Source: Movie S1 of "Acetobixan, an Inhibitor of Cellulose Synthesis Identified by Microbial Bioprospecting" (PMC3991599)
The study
The authors collect the compounds secreted by bacteria living inside switchgrass, screen them on Arabidopsis seedlings for effects on root growth, and look in living cells at the machinery that makes cellulose.

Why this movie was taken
It shows living Arabidopsis seedling cells after 4 hr in crude secretion from one Bacillus isolate, B. sp.-A; other samples were mock-treated or given secretion from a related isolate, B. sp.-B. The line carries two labels: RFP-TUA5 (tubulin, marks cortical microtubules) and YFP-CESA6 (a subunit of cellulose synthase, the enzyme complex that makes cellulose). Panels, left to right: RFP-TUA5 (grey), YFP-CESA6 (grey), merge (microtubules red, CESA6 yellow-green). Spinning-disk confocal, focused at the plasma membrane. Frames are 5 s apart; the printed clock runs 0 to 105 sec (22 frames; the caption says 61). Scale bar 10 µm. The organ and cell type are not stated for this movie.

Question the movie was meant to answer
Where is YFP-CESA6 and how does it behave in treated cells, and what do the cortical microtubules look like over the same time?

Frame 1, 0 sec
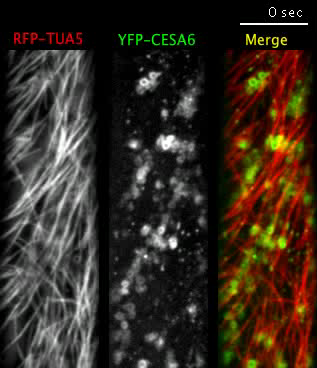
Cellulose synthase appears largely held inside this cell rather than working at its surface. CESA6 is one subunit of the cellulose synthase complex. In untreated Arabidopsis cells studied elsewhere, complexes are assembled in the endomembrane system, pass through the Golgi and are delivered to the plasma membrane. There they form dense rows of small particles that creep along cortical microtubules at a few hundred nanometres per minute, driven by the glucan chains they spin out. The movie asks whether 4 hr in the B. sp.-A secretion disturbs that delivery or activity, the microtubule tracks, or both.

Here YFP-CESA6 sits mostly in clustered bodies about a micrometre across, several with hollow centres, the ring form typical of CESA-bearing Golgi. Fainter small puncta lie between them; these could be small CESA compartments or remaining membrane complexes, and one frame cannot tell which. The expected rows along microtubules are missing. RFP-TUA5 still marks a dense, mostly oblique to lengthwise cortical array, so gross microtubule loss does not explain the missing rows, and its sharpness argues against a simple focus error. Blocked secretion or increased internalisation could each produce this state; motion will help identify the compartments, though without a mock cell here the comparison rests on other work.

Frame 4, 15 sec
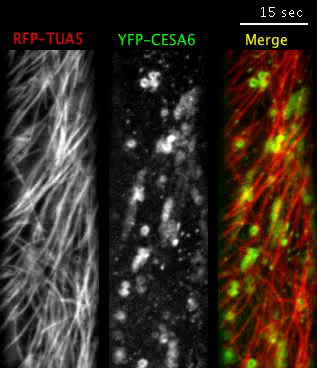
The larger CESA6 compartments are regrouping within seconds, while others stay parked, which fits Golgi stop-and-go traffic. In mid-cell, a loose cluster rearranges over successive 5 s steps as an elongated, roughly lengthwise group gathers just above it. A faint oblique chain nearby condenses into a compact body, while a neighbouring ring stays in place. Shifts of about a micrometre or more in 15 s far exceed the creep of active synthase complexes, so these bodies are organelles and not membrane complexes. In other plant cells, actin and myosin drive such movement; here that is an inference, as is some movement in depth. Intracellular motility has therefore not stopped in the secretion.

Several small puncta beside the mid-cell cluster hold their positions. An active complex would move only about 0.1 µm in this time, so they could be slow membrane complexes or tethered small compartments. The RFP-TUA5 array keeps its overall pattern, and CESA6 still forms no rows along it.

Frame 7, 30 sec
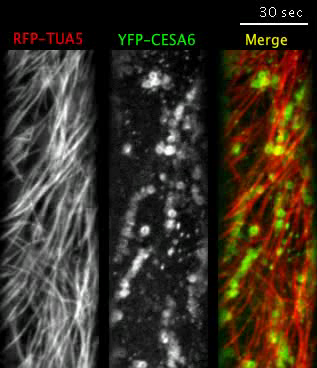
The CESA6-bearing Golgi are stringing out into files, as if travelling along shared cytoplasmic tracks. The compact body left of mid-cell loosens stepwise into an arc of separate bodies. Below it, an oblique cluster lengthens from about 4 to 8 µm until it meets the pair beneath. The elongated mid-cell group resolves into discrete rings, as expected for individual Golgi stacks, while the isolated ring between these files stays parked. The oblique file and the upper limb of the arc run parallel to neighbouring microtubules, but the arc's lower limb turns lengthwise and crosses them at about 45°. The array therefore cannot account for the whole path, and actin strands are the likelier tracks, though actin is not labelled.

The small puncta beside mid-cell mostly hold position over 15 s, but the brightest one dims as another brightens about 1.6 µm away. Both are visible together from 20 to 30 sec, so this is not one body jumping; a compartment may be leaving focus or dividing while another arrives. Either is too fast for synthesis-driven movement, so some of these puncta are probably small CESA compartments. The microtubule array changes only locally, with CESA6 rows still absent along it.

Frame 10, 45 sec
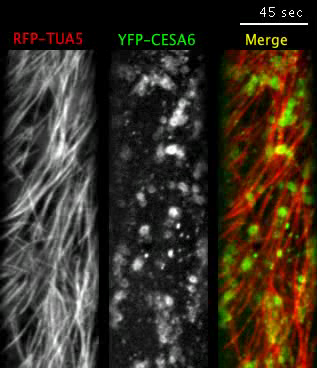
The Golgi files are transient traffic: the two lines that formed by 30 sec break up within 15 s. The 8 µm oblique file thins stepwise as its lower bodies separate toward the cell edge, leaving one compact body. The arc also breaks, with a few bodies remaining at its upper end. The isolated ring between the files stays parked, so neighbouring stacks move independently, as expected for stop-and-go transport and not for bulk drift. Another ring nearer the upper end fades in place, probably by sinking below the focal plane.

A small CESA6 punctum stands clear at the oblique file's upper tip from 35 sec and holds position as the file disperses. A spot of the same size was already there at 0 to 5 sec, so the passing Golgi probably hid it and have now uncovered it. Most mid-cell puncta also stay put while Golgi pass. In other Arabidopsis work, stress makes small CESA compartments accumulate at cortical microtubules (PMC10656550); these puncta could be such compartments, but slow membrane complexes remain possible.

The microtubule array persists but remodels in the lower cell. A transverse strand present since 0 sec bends and is lost by 45 sec, leaving lengthwise microtubules there. CESA6 rows are still absent.

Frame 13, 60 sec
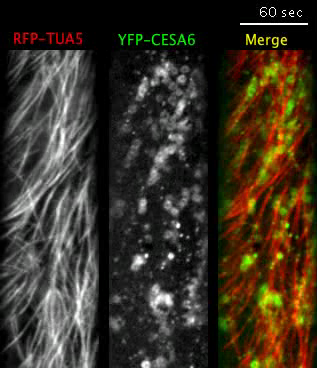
CESA6-bearing Golgi keep changing between clustering and dispersal, and a new file forms. The compact upper-middle cluster feeds bodies out along an oblique path, mostly after 50 sec, advancing its tip about 4 µm in 10 s. At roughly 0.4 µm/s this is organelle transport, not synthase creep. The file runs roughly parallel to the neighbouring microtubules, as the 30 sec oblique file did, so orientation alone cannot show whether actin or microtubules guide it; actomyosin remains likelier from other plant work.

Meanwhile the elongated group above loosens into separate rings. Lower in the cell several bodies gather around a dark centre, just where the microtubules now bow apart into a spindle shape; an unlabelled organelle pressing on the cortex could explain both. The mid-cell Golgi no longer stay parked: one fades and another shifts and is joined by neighbouring rings, so pauses are temporary.

The small puncta beside them now separate by speed. Two hardly move, as tethered compartments would. A faint one has crept steadily about 0.4 µm since 0 sec along the local microtubule direction, the pace of an active synthase complex. The brightest glides lengthwise at about 1.3 µm/min, too fast for synthesis. The microtubule array persists, still without CESA6 rows.

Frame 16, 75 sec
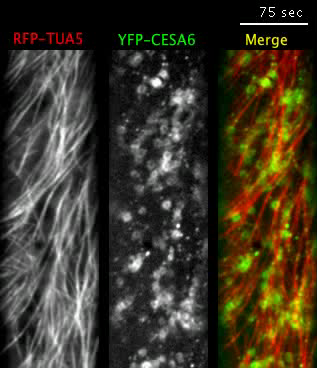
The CESA6-bearing Golgi go through another round of breakup and regrouping. The oblique file that formed by 60 sec shortens and then loosens, leaving a compact upper body among separate rings at 75 sec. Above it, an elongated group gathers into a compact cluster, while the arch of Golgi near the upper end is reduced to a bright pair and a nearby ring. The lower group around the dark centre holds until 65 sec, opens at 70 sec and disperses by 75 sec, so it was probably a brief pause. Gathering and scattering together argue for independent organelle transport and against bulk drift.

The small CESA6 puncta behave differently from one another. One at mid-cell stays fixed, while one beside the long-lived left cluster, fixed until about 65 sec, starts to shift by roughly 0.3 µm. The brightest, which has glided about 0.7 µm lengthwise since 30 sec, begins to fade at 75 sec as a short string of fainter bodies reaches it. It may have left focus, merged with them or fused with the membrane. A glide several times faster than synthase creep favours a small compartment over an active complex. The microtubule array persists, still without CESA6 rows.

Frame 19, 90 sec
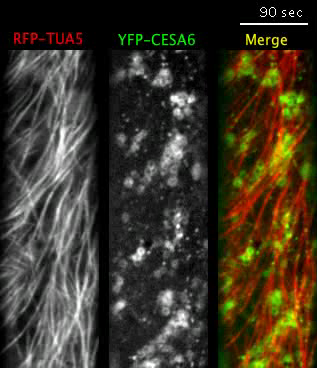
The CESA6-bearing Golgi now consolidate: rings scattered through the upper-middle cell at 75 sec draw into a dense elongated cluster by 85 to 90 sec, while the groups near the upper end pack into tight sets of distinct rings. Lower in the cell, an oblique file nearly 10 µm long forms mostly between 80 and 85 sec, too fast for anything but organelle traffic or rising into focus. It crosses the local microtubules at about 30°. Clustering in one place with extension in another again suggests stacks gathering on local tracks, probably actin.

This regrouping clears Golgi from parts of the cortex, including mid-cell, where two formerly distinct rings fade. The exposed areas hold only sparse small CESA6 puncta, so overlying Golgi glare is unlikely to be hiding dense rows of membrane complexes. The bright mid-cell punctum still holds position, and a fainter neighbour continues its slow creep. The one beside the left cluster pauses at 80 to 85 sec and then dims, but remains visible at the cluster's edge. Microtubules rearrange locally on one flank, but the array persists.

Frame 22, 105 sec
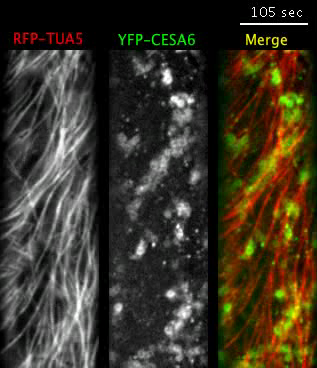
The CESA6-bearing Golgi go through a final round of regrouping. The dense upper-middle cluster unspools in 15 s into an oblique file roughly 10 µm long, with a fainter group beyond its lower end. The file follows a prominent microtubule bundle, so microtubules may help position the stacks, though unlabelled actin remains the likelier driver. The lower file breaks into separate groups, while the loose mid-cell rings compact.

The small CESA6 puncta again divide by behaviour. The bright mid-cell one has barely moved since 30 sec, so it is not carried with Golgi. A fainter neighbour has crept about 0.6 µm since 0 sec, close to 0.4 µm/min and along the microtubules, which fits a remaining active complex. One beside the left cluster shifts about 1.3 µm between 90 and 105 sec and brightens, favouring a small compartment.

Across the movie, CESA6 stays mainly in mobile Golgi-like bodies and sparse puncta, without dense membrane rows, while a dense microtubule array persists. A cell given the B. sp.-B secretion, filmed the same way, does show dense CESA6 rows. That suggests disturbed delivery or retention of synthase at the membrane here, with a little activity perhaps left; the movie cannot separate the two causes.

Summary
Cellulose synthase is normally assembled in the endomembrane system, carried through Golgi and inserted into the plasma membrane, where, in untreated cells elsewhere, active complexes form rows creeping along cortical microtubules at about 0.35 µm/min (PMC7698757). In this treated cell, CESA6 stays mainly in mobile, often ring-shaped bodies about a micrometre across, probably Golgi, plus sparse small puncta.

At 0 sec these bodies sit in clusters. By 30 sec they have strung into an arc and an oblique file, which break up by 45 sec. A new file forms mostly between 50 and 60 sec, its tip advancing at roughly 0.4 µm/s, far faster than synthesis-driven creep. It loosens by 75 sec; the stacks regroup by 90 sec and unspool into another file, roughly 10 µm long, by 105 sec. Neighbouring bodies pause or move independently, which fits stop-and-go transport, probably on unlabelled actin. The small puncta are mixed: some stay fixed while Golgi pass, some creep along microtubules, and a few glide or shift faster. The dense microtubule array persists but remodels locally: in the lower cell a transverse strand is lost by 45 sec, and lengthwise microtubules bow apart where Golgi ring a dark centre at 60 sec.

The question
The movie answers partly. Location is clear: at 0, 30, 60, 75 and 105 sec, YFP-CESA6 lies mainly in Golgi-like bodies and sparse puncta, without dense membrane rows even where Golgi have cleared. The companion cell given B. sp.-B secretion has dense CESA6 particles in short rows along its microtubules and few Golgi, so the label and focal plane can show rows. Behaviour is clear for the large bodies, which cluster, file and disperse within seconds. The small puncta that could be followed for a minute or more move at a median of about 0.2 µm/min, mostly near the local microtubule direction, against about 0.3 µm/min in the companion cell. Some active complexes may therefore remain, though individual puncta cannot be identified with certainty. RFP-TUA5 shows a dense, oblique to lengthwise array throughout, so wholesale microtubule loss does not explain the missing rows. One cell per secretion, with no mock or pre-treatment frames, cannot show that the secretion caused this state, or separate failed delivery from internalisation.

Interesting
1. The small CESA6 puncta are not one population. Near mid-cell one stays fixed from 30 to 105 sec, a faint one creeps about 0.6 µm along the microtubules over the whole movie, and a bright one glides at about 1.3 µm/min until it fades at 75 to 80 sec. The fixed and gliding ones may be small CESA compartments, which in other work accumulate when synthesis is inhibited but also occur in unstressed, fully elongated cells (PMC10656550); the creeping one may be an active complex. Confidence is moderate. Test with longer kymographs, a compartment marker and microtubule depolymerisation.

2. Golgi files form repeatedly. The 30 sec oblique file, the upper limb of the arc and the 60 and 105 sec files run parallel to microtubules, but the arc's lower limb crosses them at about 45° and the 90 sec lower file at about 30°. Actin may drive transport while microtubules help position paused stacks. File formation is certain, the mechanism a guess. Test by labelling actin and applying latrunculin or oryzalin separately.

3. The microtubules lie about 15° from the cell's long axis on average, whereas rapidly elongating cells usually have transverse arrays. The secretion might have reoriented them as growth slowed. However, the B. sp.-B cell, with its CESA6 rows intact, also has an oblique array, and untreated hypocotyls shift from transverse to longitudinal arrays toward the base (PMC8837939), so cell type or age could explain this equally well; confidence is low. Test by imaging age-matched mock and treated cells from before treatment through 4 hr, while measuring elongation.

